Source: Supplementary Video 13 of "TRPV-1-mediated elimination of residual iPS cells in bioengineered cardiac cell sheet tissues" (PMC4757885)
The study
The authors work with human induced pluripotent stem (iPS) cells and with cardiomyocytes and fibroblasts differentiated from them, which are used to build cardiac cell sheets. They test how culture at 42 °C, or chemical agonists of the heat- and capsaicin-sensitive cation channel TRPV-1, affect each cell type.

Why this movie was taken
It belongs to a set of three comparing iPS cell-derived cardiomyocytes after 1 day with vehicle or with the TRPV-1 agonist N-oleoyldopamine (OLDA) at 5 µM or 0.5 µM. This one is the 0.5 µM dose. It is a single field of living cells in a culture dish, apparently phase contrast, with no fluorescent marker; original magnification ×10. There is no printed clock, label or scale bar, and the frame interval is not given. Whether this culture was drug-purified for cardiomyocytes or also contains other cardiac cells such as fibroblasts is not clearly stated.

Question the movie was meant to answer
What is the contractile behaviour and appearance of the cardiomyocytes after a day with this dose of OLDA?

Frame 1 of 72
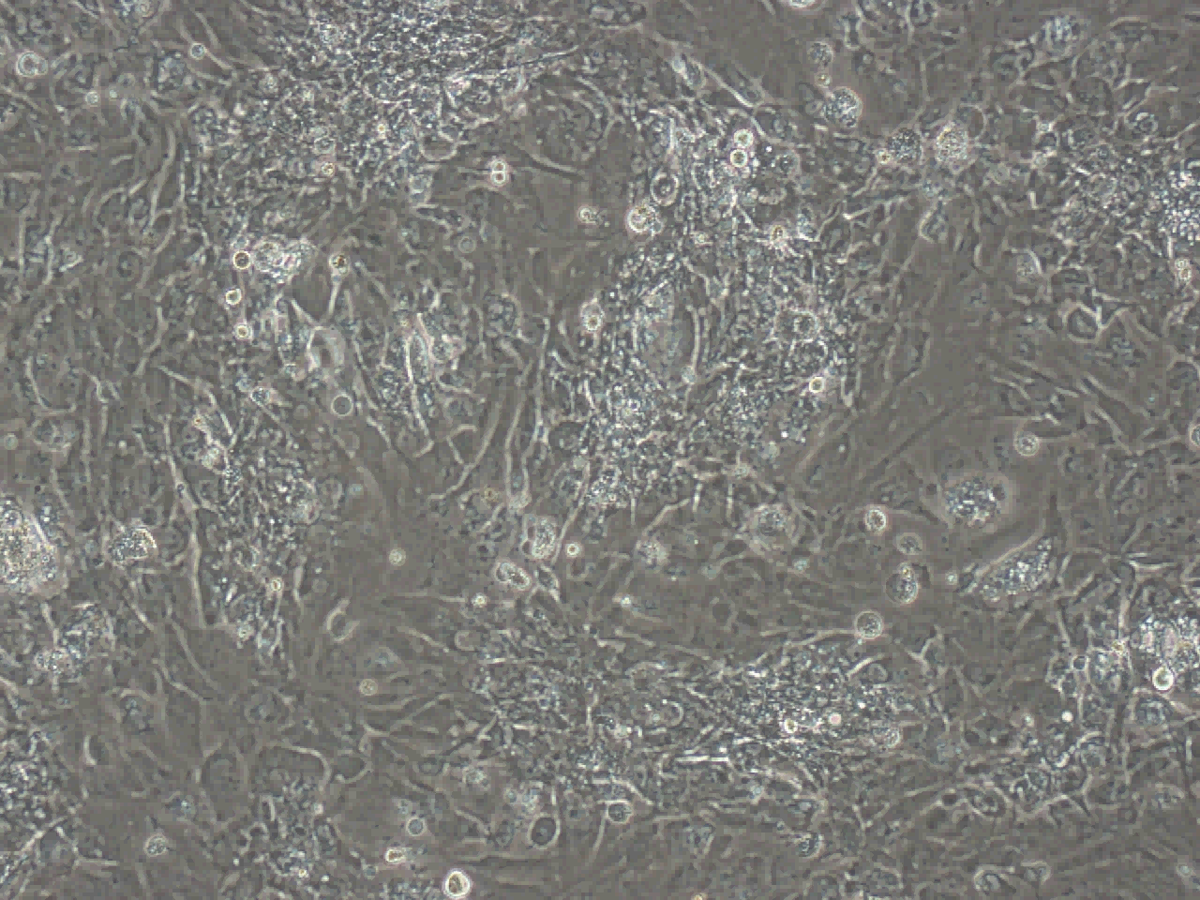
The culture is a layer of human iPS cell-derived cardiac cells. Cardiomyocytes normally depolarise spontaneously here; calcium entry and release from the sarcoplasmic reticulum then drive sarcomere shortening, and gap junctions pass the impulse on, so coupled patches twitch together and drag their neighbours. TRPV-1 is a calcium-permeable cation channel, so OLDA could in principle disturb calcium handling, slow or stop beating, or kill cells that overload. The movie asks whether the cardiomyocytes still contract and look healthy after a day at 0.5 µM.

The layer is still attached and largely intact. Dense, granular, phase-bright clusters, probably multilayered cardiomyocyte aggregates, are joined by elongated cells and strands that often run alongside or radiate from them, as expected where tissue is under tension. Between them lie thin, flat areas, which may be spread fibroblast-like cells or thinly spread cardiomyocytes; without a marker I cannot tell. Scattered rounded, refractile cells sit on or among the layer and are probably dying or detached, but some are common in such cultures, so they cannot be blamed on OLDA without the vehicle movie. One frame cannot show beating; rhythmic, coordinated displacement of the clusters and strands would.

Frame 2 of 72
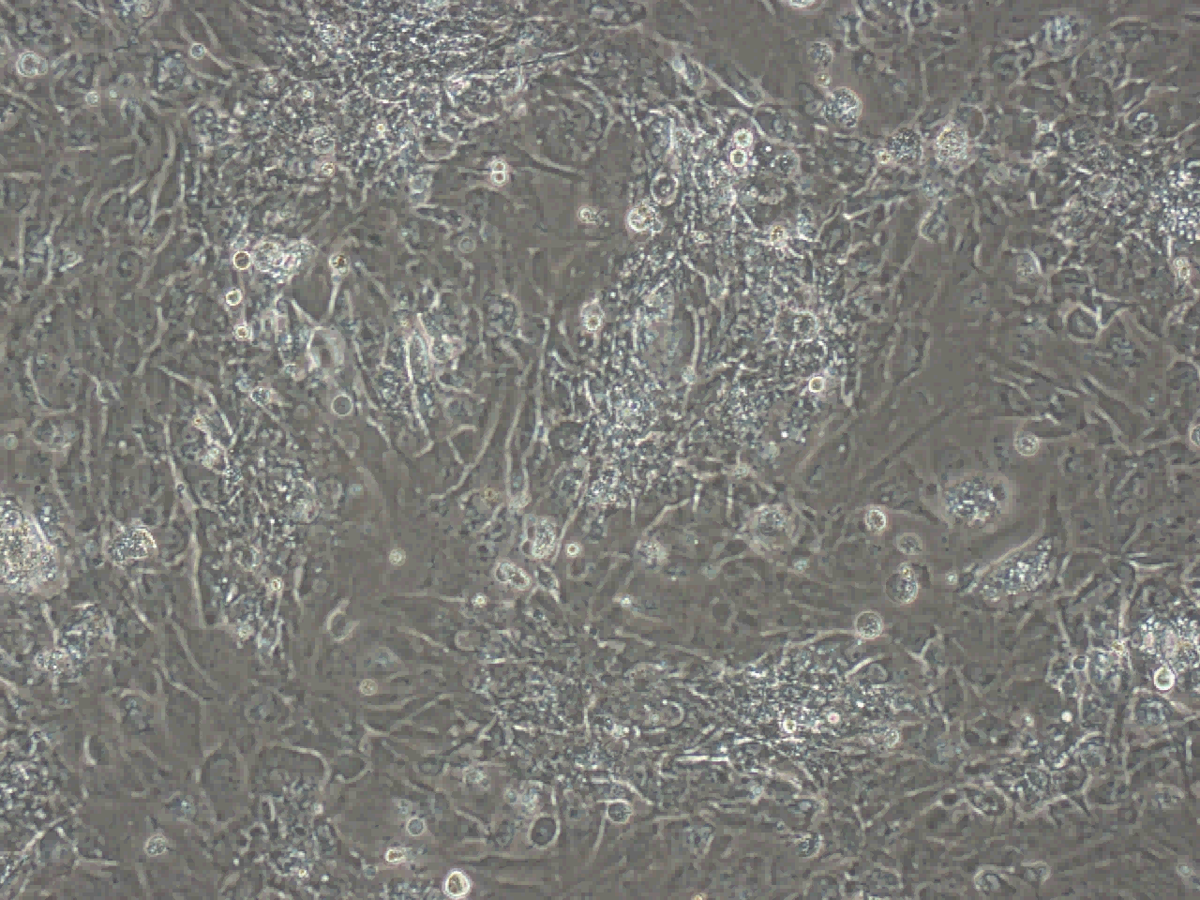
The cardiomyocytes contract in this single step. In the lower granular patch, the centre draws in on itself and its two small rounded cells are pulled inward together by about a tenth of their own diameter. The upper part of the central aggregate, the cluster at the right edge and, less far along, the large cluster at the upper edge shorten in the same step. The motion converges on the middle of each cluster while its rim is stretched. That is what a sarcomere-driven twitch does, and compression flicker would have no such common direction.

Nearly simultaneous shortening in separate clusters suggests that they share one impulse, although voltage and calcium are not visible. The flat cells and most rounded cells in the gap hold still, so the field itself has not shifted and the stretching rims seem to take up the force. One contraction gives no rhythm yet; the test is whether the clusters lengthen again and repeat. No cell newly rounds up or detaches.

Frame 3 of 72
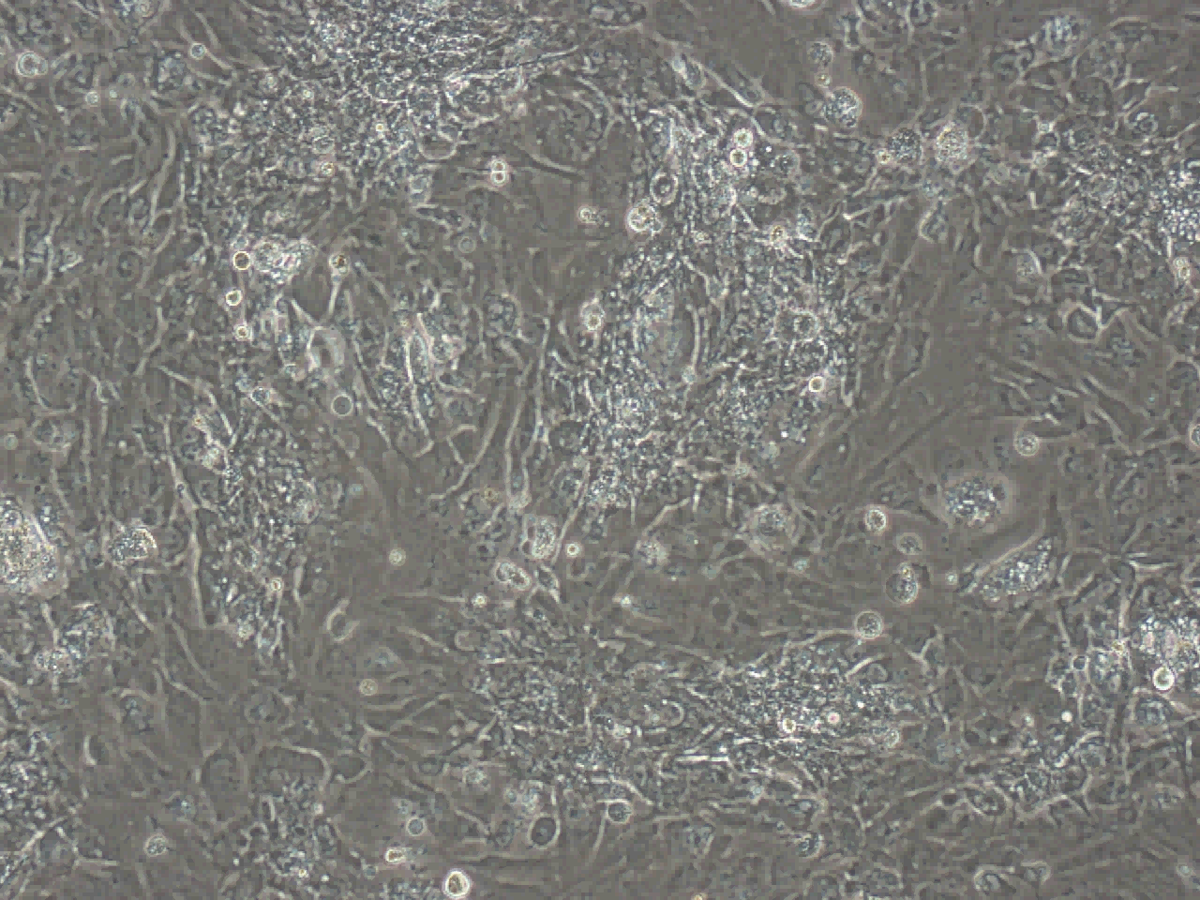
The twitch is passing its peak, and the clusters are not all at the same point in it. The centre of the lower granular patch and the upper part of the central aggregate have started to lengthen, while the large cluster at the upper edge of the field is still shortening and reaches its most contracted state. The two small rounded cells riding near the rim of the lower patch remain pulled inward, so that side of the patch is still loaded.

A lag of a fraction of a beat between clusters fits an impulse that reaches them in sequence, or clusters that shorten at slightly different speeds; with so few frames per beat these cannot be separated. Lengthening means that the cardiomyocytes are already relaxing, presumably as calcium is pumped back into the sarcoplasmic reticulum, which argues against a held, calcium-overload contracture. The flat cells in the gap again barely move, and no cell newly rounds up or blebs.

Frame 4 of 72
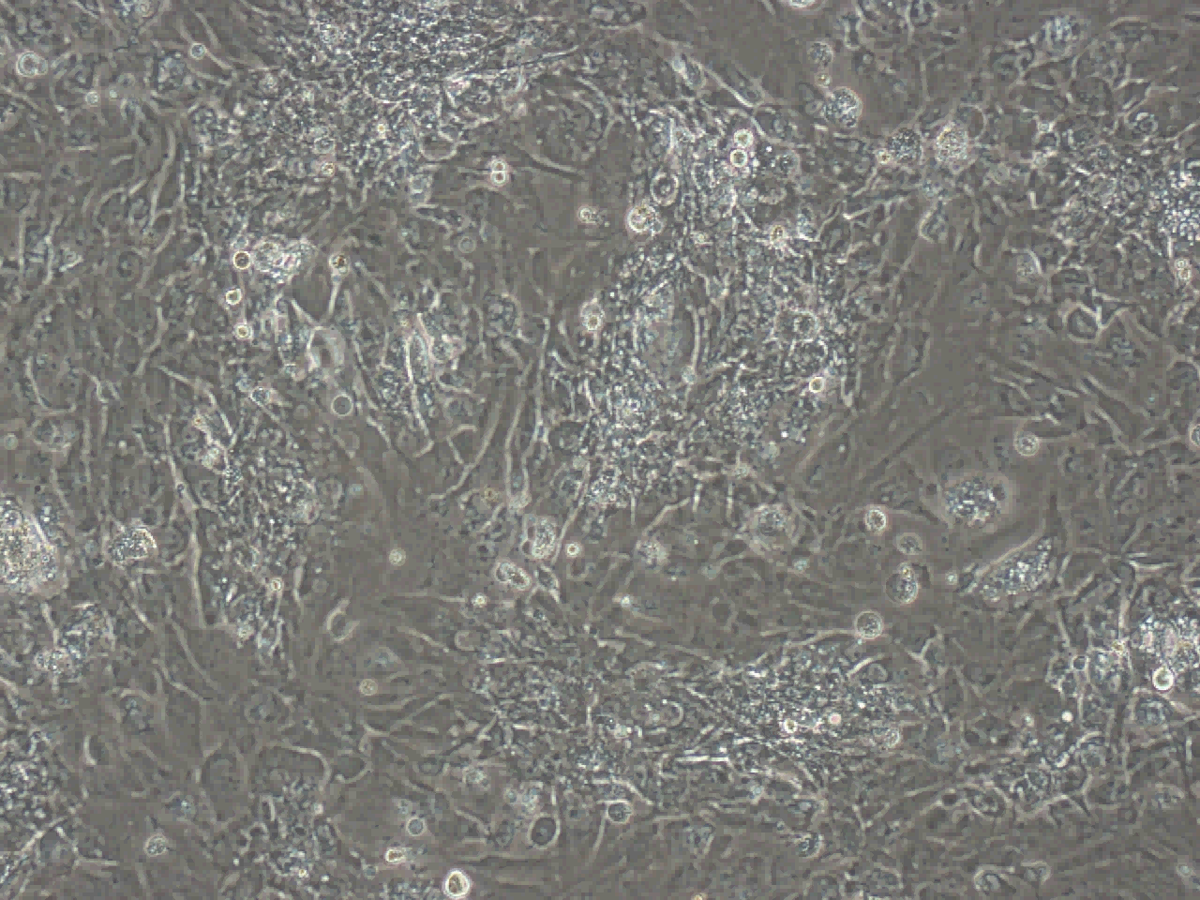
The cardiomyocytes finish relaxing and the first complete beat is over. The lower granular patch, the central aggregate and the clusters at the upper and right edges have all lengthened back to nearly the layout they had in the first frame, and the two small rounded cells on the lower patch ride back outward with it.

Movement that converges on each cluster, reverses and returns to the starting layout is a contraction cycle, spread over about three frames. Return of all the clusters together means that most of them follow one cycle rather than twitching independently. Such full lengthening needs calcium to be cleared and cross-bridges to detach in each beat, though calcium itself is not visible. Whether this is a regular rhythm needs further cycles. The flat tissue between clusters again hardly moves, and the layer stays attached with no new rounding or blebbing.

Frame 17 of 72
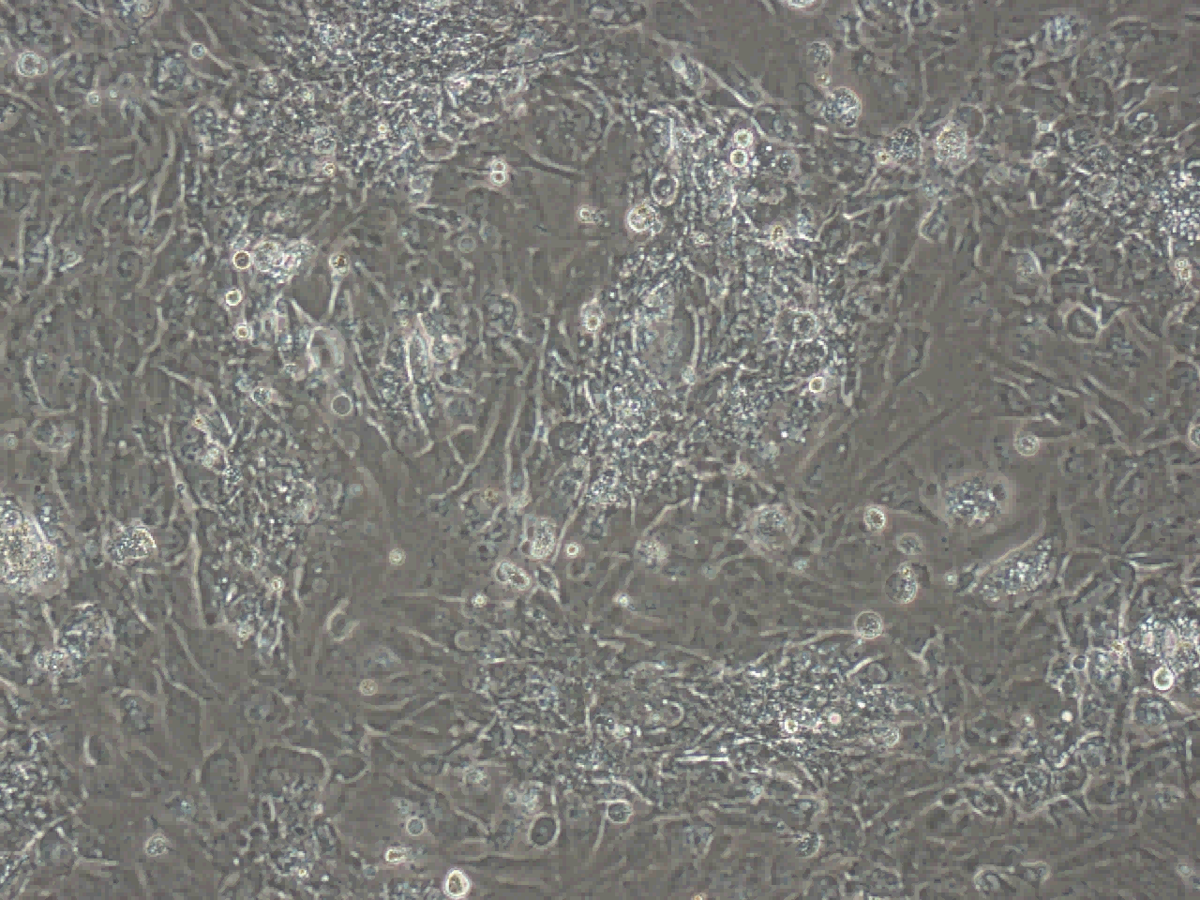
The cardiomyocytes beat regularly: four more contractions pass in this interval, one about every three frames, and frame 17 falls close to the relaxed state after the fourth. Each time, the lower granular patch, the central aggregate and the clusters at the upper and right edges draw in towards their own centres and lengthen again, and a cell-rich strip on the left side twitches weakly with them. The clusters keep the same rhythm, so they are probably paced by one source and coupled, perhaps through thin strands of cardiomyocytes or through the flat cells between them.

The flat tissue in the gap barely moves, because the rim of each cluster stretches as its centre shortens and takes up the force. With only about three frames per beat, the shape of each twitch is poorly sampled. Clusters return to their resting layout and none stays shortened, which argues against sustained calcium-overload contracture. A small, rounded cell in the gap creeps steadily sideways, independently of the beat, and is probably loosely attached.

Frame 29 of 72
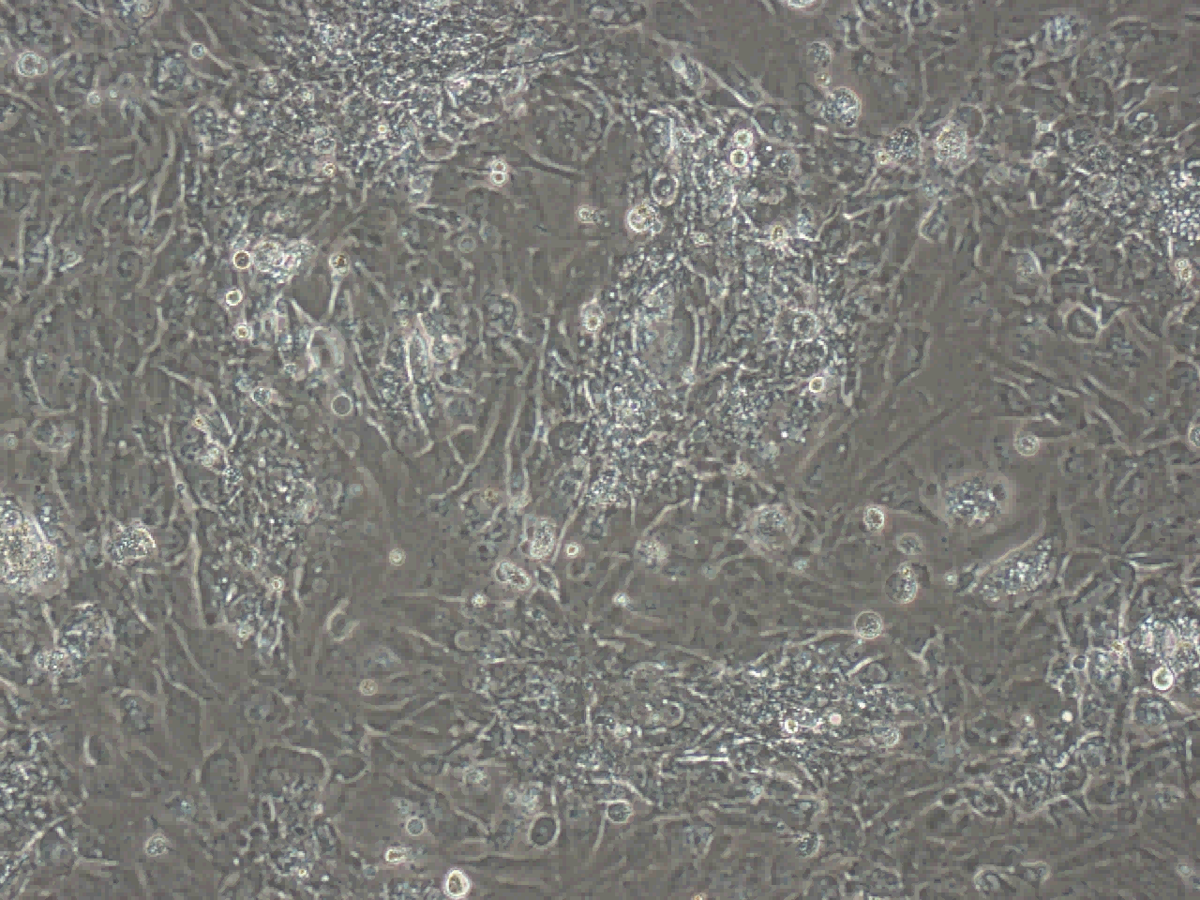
The cardiomyocytes keep beating at the same steady rate, with four further contractions since frame 17, and they are relaxed in frame 29. In each beat the two small rounded cells on the lower patch move inward together by roughly a fifth of their own diameter, are partly back one frame later and at rest the frame after. A rounded cell on the edge of the central aggregate moves in step, though less, so the aggregate pulls on cells attached to it. The large cluster at the upper edge and the one at the right edge beat in the same cycle.

A constant rhythm shared by clusters separated by nearly motionless flat tissue is good evidence that they are electrically coupled or driven by a common pacemaker, although the path between them is not visible. Beats that return to the same resting layout fit effective calcium removal and argue against progressive contracture. No cell newly rounds up or detaches.

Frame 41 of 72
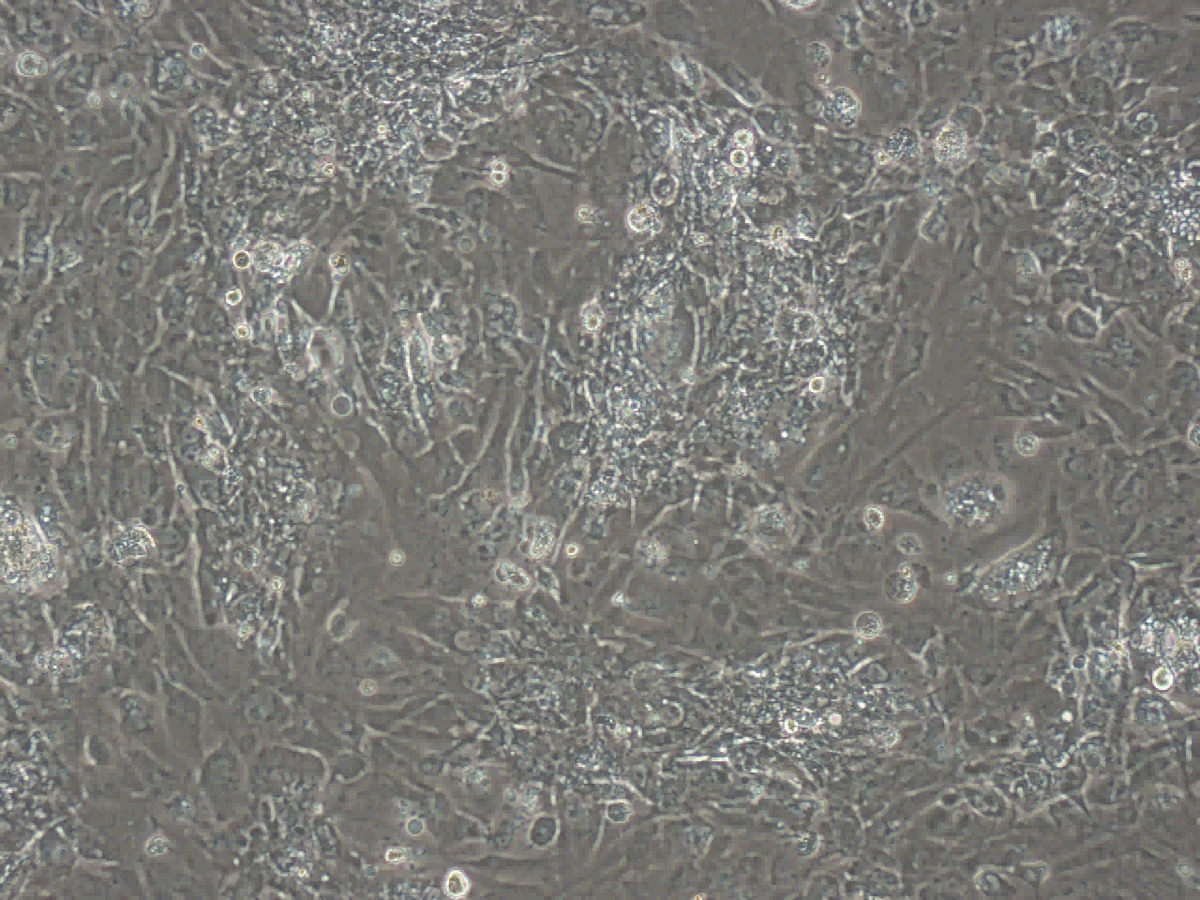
The cardiomyocytes contract four more times in this interval, again once every three frames, and frame 41 shows them relaxed. The two small rounded cells on the lower patch move inward side by side, keeping almost the same spacing, because the whole rim they ride on is drawn towards the patch centre. Around frames 39 and 40 the patch is near full shortening in both frames, and by frame 41 it has lengthened, so the contracted state lasts longer than the rest between beats.

The central aggregate shortens in the same frames, as do the clusters at the upper and right edges, and the match between them is almost exact here. This supports one impulse driving all the clusters over independent pacemakers, which would drift apart. Beat size and rhythm show no obvious weakening, and there is no contracture, new rounding or detachment. Coordinated contraction is therefore compatible with a day at this OLDA dose.

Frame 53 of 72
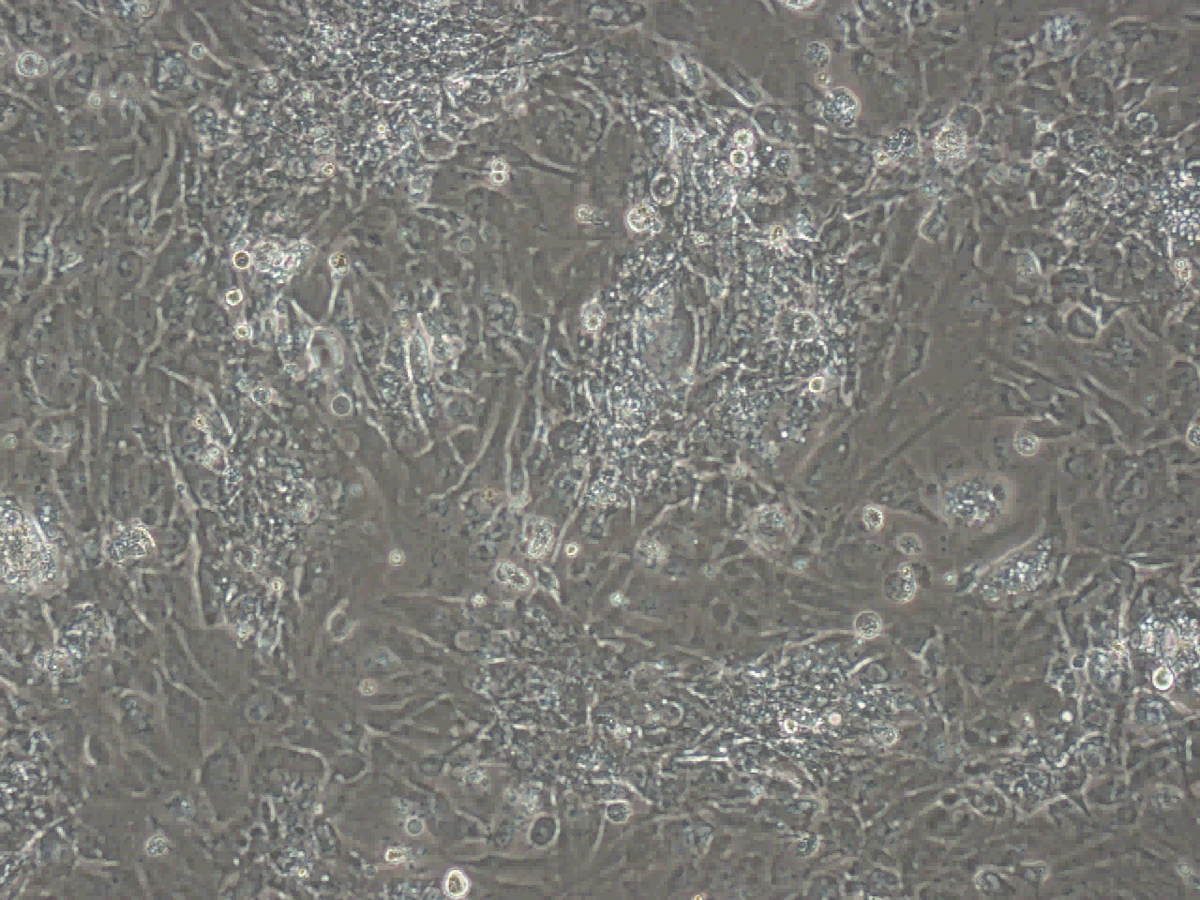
The cardiomyocytes keep the same rhythm through four further contractions, and the lower patch is almost fully lengthened again in frame 53. Just before, in frames 51 and 52, its centre is drawn in and the two small rounded cells riding on it are pulled inward by about a sixth to a fifth of their own diameter. The central aggregate and the right-edge cluster shorten with it, and the large upper-edge cluster follows slightly behind, as it did in the first beat.

A small lag that recurs beat after beat is what conduction from a common source would give, with the impulse or the shortening arriving later in one cluster; the sampling is too coarse to trace the route. The flat tissue of the gap still takes up little movement. Resting layout and attachment are preserved over many beats, so the cells keep relaxing between contractions, with no sign of progressive contracture or new rounding.

